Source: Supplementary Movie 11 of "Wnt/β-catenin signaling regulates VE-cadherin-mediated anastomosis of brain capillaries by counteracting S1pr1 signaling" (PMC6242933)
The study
The authors image living zebrafish embryos to study how hindbrain capillaries (central arteries, CtAs) develop. They manipulate Wnt signaling, sphingosine-1-phosphate receptor signaling and endothelial junction proteins, including the adhesion molecule VE-cadherin.

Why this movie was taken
It is the heterozygous sibling (ve-cadherin ubs8/+, one mutant copy) filmed for comparison with homozygous mutants. Tg(fli1a:lifeact-GFP) labels the actin cytoskeleton of endothelial cells, shown here in greyscale. It is a confocal time-lapse of one embryo in a single panel, starting at around 32 h post fertilization. The view is probably dorsal, anterior to the left, as in the related movies. CtAs grow from two bilateral vessels, the primordial hindbrain channels, and can connect to the midline basilar artery or to each other; none of these is labelled in the frames. The interval is not given in the available text, and the small printed clock is hard to read. Scale bar appears to be 20 µm.

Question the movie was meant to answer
How do the endothelial cells of the hindbrain vessels behave, and what do the vessels look like over time, in an embryo carrying one mutant copy of ve-cadherin?

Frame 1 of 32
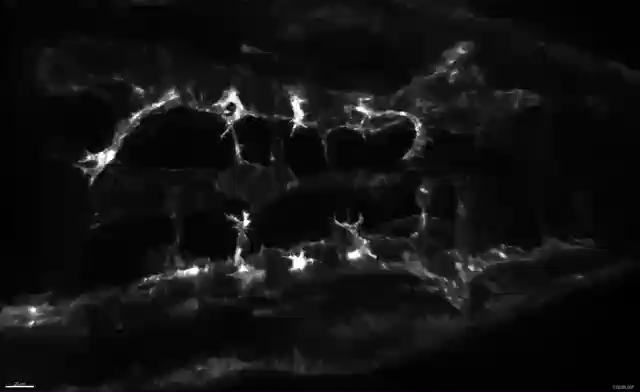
Endothelial cells are vascularizing the hindbrain by sprouting: central arteries (CtAs) bud from the two primordial hindbrain channels, one along each side, and grow inward through neural tissue. In zebrafish, tip cells need Wnt/β-catenin signaling to start this invasion (PMC4456509), although in this study's companion movies a Wnt block at 26–29 h spares sprouting and impairs joining. A tip cell leads with actin-rich filopodia, and follower cells stay attached through VE-cadherin junctions, which are anchored to actin. Sprouts must then stop exploring, connect to the basilar artery or each other, and form lumens. Complete loss of VE-cadherin leaves lumens discontinuous (PMC6119192); this sibling shows whether one working copy is enough.

At about 32 h the network is partly built and actively sprouting. Lifeact-GFP reports endothelial F-actin, and it is strongest in compact, spiky cells along both channels, probably new or early sprouts, and in branched tips that have advanced toward the midline, where filopodia fan out. Sprouts on the two sides are at different stages: some are short buds, others long stalks. One thin process already reaches a faint midline structure, probably the basilar artery, though a single projection cannot prove contact. A fine strand runs between sprout bases along one side, but it borders the faint channel and is probably the channel's wall rather than a join. Dim cross-links to the midline are probably the ventral channel-to-basilar connections that precede CtAs (PMC4456509). Whether any of these vessels carry flow cannot be told from actin alone.

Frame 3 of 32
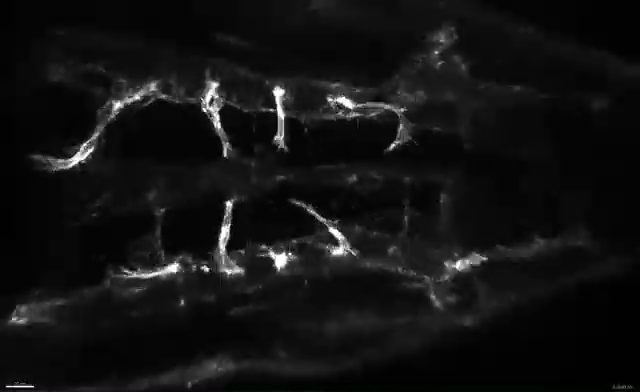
The sprouts are shifting from exploring to extending, as actin that fed many filopodia is reorganised into elongated stalks. The compact bud on one channel grows into a straight sprout toward the midline. Its F-actin now forms two parallel lines, which could be cortex, paired junctions or an early lumen; lifeact alone cannot decide. Its neighbour, earlier a thin process, thickens into a robust stalk, probably as more cell body or a follower cell moves in.

Opposite, one branched tip straightens and loses most side filopodia, while another goes through a forked stage before keeping a single oblique process, so these tip cells seem to select one protrusion and withdraw the others. A fine process elsewhere fades, probably by retraction. The long arched sprout also advances anteriorly, but one spiky bud stays short, so progress remains uneven. Several tips now approach the faint midline vessel, but stable connection is not yet shown.

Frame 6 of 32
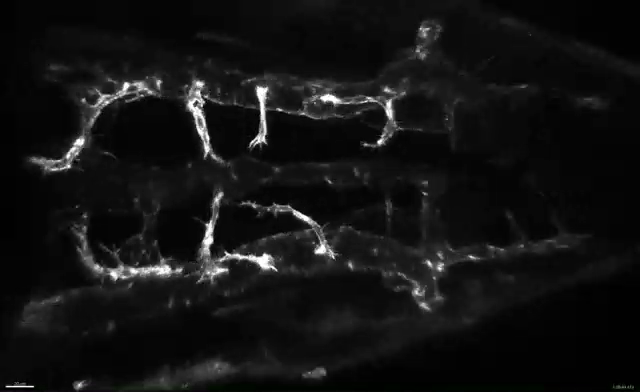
Endothelial cells are now steering and joining as well as elongating. On one channel, a cell lying along the vessel extends anteriorly, then turns toward the midline behind a filopodial tip. That sprout soon thickens, probably as more cell body moves in. The spiky bud that had stayed short sends an actin-rich process along the channel to the base of the neighbouring stalk. They now appear to touch, though lifeact cannot show whether a VE-cadherin junction has formed. The oblique sprout bends anteriorly, suggesting guidance by local cues rather than a straight course to the midline.

Opposite, one stalk extends a fine process onto the faint midline vessel, and it persists, making contact more convincing. Its F-actin outlines a dark core, perhaps an early lumen. The neighbouring sprout gains little length but splays its tip filopodia again. The arched vessel and the oblique sprout also regrow side protrusions, so the earlier filopodial withdrawal was not a permanent choice of one protrusion.

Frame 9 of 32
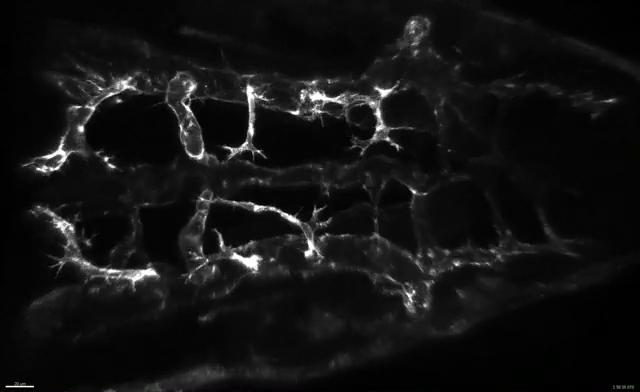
Two central arteries are switching from solid-looking sprouts to wide tubes, probably as pressurised blood from the hindbrain channel opens and inflates their lumens. One stalk swells first and its counterpart across the midline follows, each within a single imaging interval. In both, dense F-actin gives way to a thin cortical outline around a broad dark core, supporting lumen expansion rather than added cell body. Bright internal rings and folds could be junctions or membrane at the lumen front. The second tube ends in a smooth, rounded tip beside the midline vessel, so its earlier contact is probably not yet an open connection, and flow remains unproven.

The oblique sprout extends anteriorly until its tip reaches the distal end of the first inflated tube, suggesting CtA-to-CtA joining, though overlap in depth is possible. Sprouts that have not inflated keep exploring: several tips splay filopodia, and the spiky bud sends a new process toward the midline. One mutant copy therefore still permits rapid inflation.

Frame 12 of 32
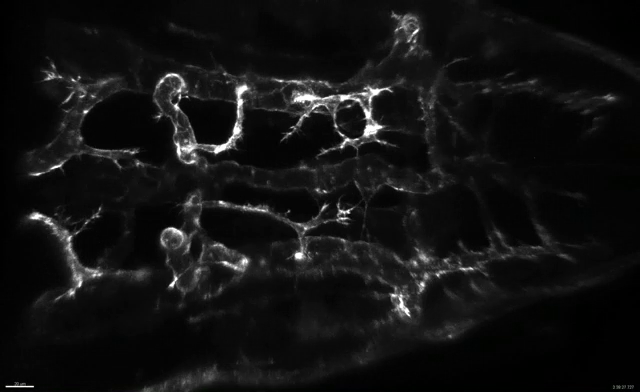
Endothelial cells are now joining neighbouring central arteries to each other. On one channel, the uninflated stalk sends a tip process anteriorly onto the distal end of the second tube to inflate; the link then thickens, sheds side filopodia and gathers F-actin at the contact. That sequence fits anastomosis, with actin probably reinforcing a new junction, although VE-cadherin is not visible here. Across the midline, the spiky bud's process meets the side of the tube that inflated first, enclosing a small gap. The bud's dense actin then opens into a hollow outline, suggesting its own lumen is expanding.

That first tube bulges sideways into an actin-rimmed sphere, about 14 µm across, while its distal part narrows. Pressure against a blind or poorly drained lumen could balloon the wall; a rounding, perhaps mitotic, cell is an alternative. The anterior sprout beside the second tube also widens as its actin dims. Elsewhere exploration continues: posterior processes close into a ring, the oblique sprout extends a posterior branch, and two opposite sprouts send new processes toward the midline.

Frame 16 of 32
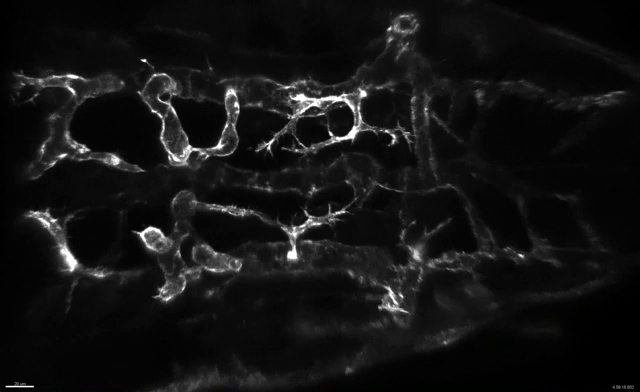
Lumen opening is now spreading along the newly connected central arteries. In the stalk that anastomosed with its inflated neighbour, actin splays at the bend, then its walls separate into two bulges with a constriction between, leaving an actin-outlined tube. The bridge stays narrow, so a continuous lumen, let alone flow, is unproven; blood pressure from the channel probably drives expansion. The spiky bud becomes a wide tube too, and the anterior sprout's medial branch swells.

Across the midline, the basilar artery pushes out a blunt bulge while the oblique sprout's posterior branch reaches toward it; they then appear to touch, suggesting that the artery takes part in making the connection. The actin-rimmed sphere shrinks, then elongates behind spiky filopodia. That favours a blind, hollow branch resuming sprouting over a mitotic cell.

The posterior ring of processes thins on one side while a fine strand bridges adjacent arms, so connection and remodelling still overlap with exploration.

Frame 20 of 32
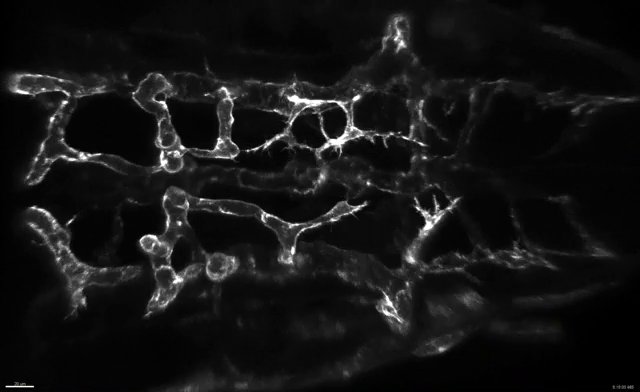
The anterior half of the network is turning connections into tubes, but its lumens remain unstable. The anterior sprout's medial branch hollows out, and its tip reaches the distal end of the second tube to inflate and stays there, suggesting another CtA-to-CtA anastomosis. That second tube then narrows into actin-ringed compartments with a rounded end, and the bulge at its neighbour's bend shrinks too; pressure probably redistributes, or actomyosin tightens the wall. The bridge between them stays thin.

Across the midline, the oblique sprout's F-actin separates into two walls continuous with the tube that inflated first, and the dense anterior sprout opens likewise, while the former spiky bud's tube rounds into a ring. The oblique sprout's posterior branch, however, loses its link with the basilar artery, whose bulge flattens: that contact was transient or only an overlap.

Connection-making has moved posteriorly. The ring sends a thin process medially onto the basilar artery, and F-actin builds up where they meet, while its anterior arm reaches the anastomosed stalk's bend. A posterior sprout opposite thickens and advances medially with an actin-rich, branched tip.

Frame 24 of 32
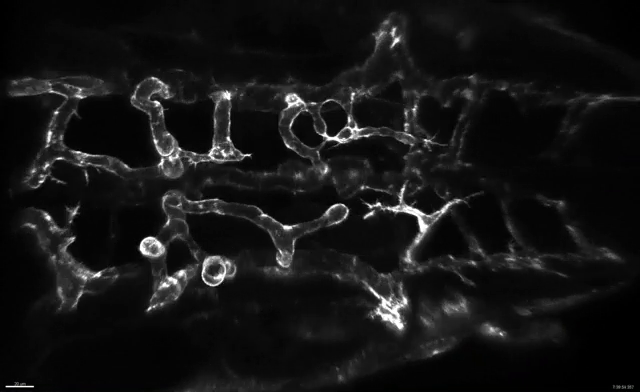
The network is now losing a weak link while opening a stronger route. The ring's anterior arm, which had reached the anastomosed stalk's bend, stretches into a thin strand, then parts, leaving a spiky stump on the stalk. As it parts, the ring's anterior limb swells from a dense cord into a wide, curved tube with a short neck onto the basilar artery. Blood pressure probably opened it, but from which end is unclear: the limb's root on the channel stays actin-dense, and flow is not visible. The bridging strand and posterior arm hollow next, the latter with narrow waists that suggest separate lumens fusing.

Across the midline, the oblique sprout's posterior branch drops its filopodia. Its tip balloons beyond a thin constriction, which then widens into a smooth, blind-ended tube, so inflation can precede connection. The side branch of the first-inflated tube and the former spiky bud's tube both become sharp rings with dense actin rims, the larger about 14 µm across. Actin may be resisting pressure there, though a tube running in depth and seen end-on would look similar. The posterior sprout remains exploratory, splitting into anterior, medial and posterior processes.

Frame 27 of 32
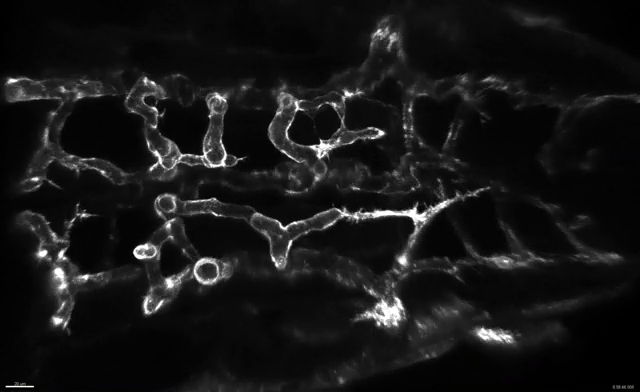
Two blind central arteries on the same side now appear to be joining, a further CtA-to-CtA anastomosis. The posterior sprout loses its medial process and drives its actin-dense anterior one toward the smooth-ended tube of the oblique sprout. Most filopodia belong to this advancing sprout; the tube's end tapers and shows only one or two short spikes as the two meet in a straight, actin-rich strand. Approach is therefore mainly from one side, though the inflated tip may also respond. The strand looks solid, so a shared lumen is unlikely yet, and the posterior process keeps advancing.

Opposite, the curved limb's neck onto the basilar artery widens into a broad tube, then pinches into a rounded compartment, the most convincing CtA-to-basilar connection so far. The ring's bridging strand, hollow before, thins to a thread. In other zebrafish vessels, lumen collapse can precede cell withdrawal during pruning (PMC4401649), which fits. The posterior arm instead shortens, loses its spiky tip and hollows. The older bridge between the second-inflated tube and its neighbour loses spikes and gains two parallel walls, consistent with a narrow lumen. The opposite anterior sprout narrows and its actin clumps, perhaps as its lumen partly collapses.

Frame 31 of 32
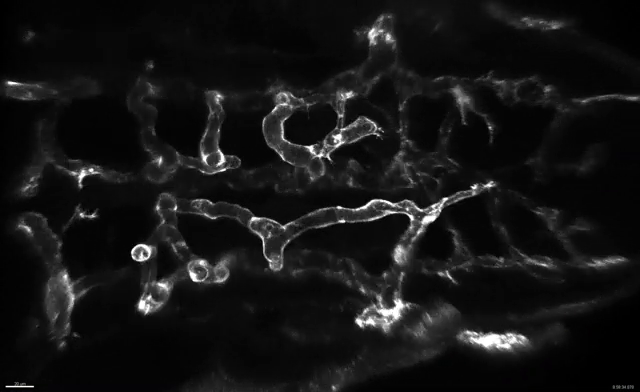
The new CtA-to-CtA join has become a tube, so this anastomosis passes from cell contact to a lumen spanning both partners. The actin-rich strand stays solid and spiky at first. Two walls then separate along it, about an hour after the partners first touched, and it widens into a smooth tube reaching the posterior sprout, whose stalk and advancing process also begin to hollow. Pressure entering from the already inflated partner probably drives this, though flow remains unproven.

Opposite, the older bridge widens between two clear walls, and the filopodial tip beside it rounds into a blunt bulge. The ring's posterior arm inflates further, with actin-outlined internal compartments and a spiky tip, while the bridging thread disappears and the two gaps beside it merge into one.

The opposite anterior sprout's clumped actin disperses as its base swells, suggesting reversible lumen narrowing, while its medial process still explores. The large ring formed by the former spiky bud's tube shrinks slightly and gains an inner fold. Some anterior dimming is probably focus drift. One mutant copy therefore permits both anastomosis and lumen formation here.

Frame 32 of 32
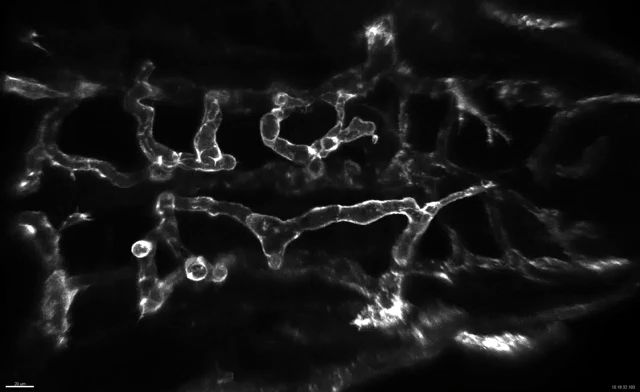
The newly joined central arteries keep their shared tube while its lumen extends into the posterior sprout's stalk. The stalk's patchy actin clears into two walls around a broad core with a rounded end near the channel. Because actin stays dense below that end, the lumen was probably inflated from its anastomosed partner rather than from its own base.

Across the midline, the older bridge stays tubular. At its junction with the neighbouring stalk, a closed actin ring becomes open, inward-pointing folds, perhaps a septum between lumens giving way. The curved limb, however, pinches into an oval compartment beside narrow waists, and its posterior arm slims, so inflation remains reversible there. The anterior sprout's medial branch is sharp again and clearly tubular, supporting focus drift as the cause of its earlier dimming.

Farther posteriorly, filopodial sprouts still explore. With one mutant ve-cadherin copy, endothelial cells connect and form tubes, but the network remains unfinished; flow and any subtle defect cannot be judged here.

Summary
Endothelial cells build hindbrain central arteries by sprouting from the primordial hindbrain channels behind filopodial tips, joining other vessels, and opening lumens. Lifeact-GFP reports their F-actin. The printed clock implies about 20 min per frame and just over 10 h in total, so the movie runs from about 32 to 42 h post fertilization.

During the first 2 h, sprouts extended and turned toward the midline. By 2 h 40 min (frame 9), two had become wide tubes with thin cortical actin. By 3 h 40 min (frame 12), neighbouring central arteries were joining, and by 5 h (frame 16) lumens had spread along several of them. From 6 to 8 h (frames 20–24), tubes narrowed and re-expanded, one weak link broke, and a curved posterior tube opened with a neck onto the basilar artery. At 8 h 20–40 min (frames 26–27), two sprouts met in an actin-rich strand, which was a continuous-looking tube by 10 h (frames 31–32). Blood pressure probably drove inflation, but flow was not visible.

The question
The movie answers it for the visible steps. In this ve-cadherin ubs8/+ embryo, endothelial cells sprout, keep contacts and form smooth, actin-lined tubes that join neighbours. Frames 9–16 show inflation and the first joins; frames 26–32 show the clearest sequence, from solid strand to tube, with walls separating about an hour after contact. The study reports under 2 h on average from contact to lumen in controls; other joins here took longer. The vessels also stay dynamic, with lumens that narrow, lost contacts (frames 19 and 23) and late filopodial sprouts. The study's control (Movie 5) shows the same wide tubes, ballooning blind tips and pinched compartments, so these are not signs of a missing copy. In the companion Movie 12, presumably the homozygous mutant, sprouts also meet, but their strands stay narrow, spiky and actin-dense for over 13 h. One working copy therefore looks sufficient for connection and tube formation, which agrees with the discontinuous lumens reported in ubs8 null mutants (PMC6119192). A subtle defect cannot be excluded: each movie shows one embryo, with no junction marker or flow signal. Connections to the basilar artery are less certain than those between central arteries.

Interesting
First, an inflated, blind-ended tube met the posterior sprout while showing only one or two short spikes; nearly all the filopodia came from the uninflated partner (frames 24–27). A pressurised tip may be mostly a passive target. I am fairly sure of the sequence, but not of the cause. Single-cell labelling and a lumen dye would test it.

Second, the posterior sprout's lumen seemed to arrive from its joined partner, because its base stayed actin-dense while the distal stalk cleared (frames 31–32). New vessels might be opened from their far end. My confidence is moderate. Intravascular dye, or laser-closing the partner tube, would test it.

Third, a side branch of the first-inflated tube and the tube made by the spiky bud became dense actin rings, roughly 8–16 µm across, that changed size repeatedly (frames 12–32). Actomyosin may be resisting pressure in blind, poorly drained pockets. My confidence is low, since tubes running through depth would also look like rings, and a rounded cell is possible. Three-dimensional reconstruction with nuclear and myosin reporters, plus brief slowing of the heart, would separate these.

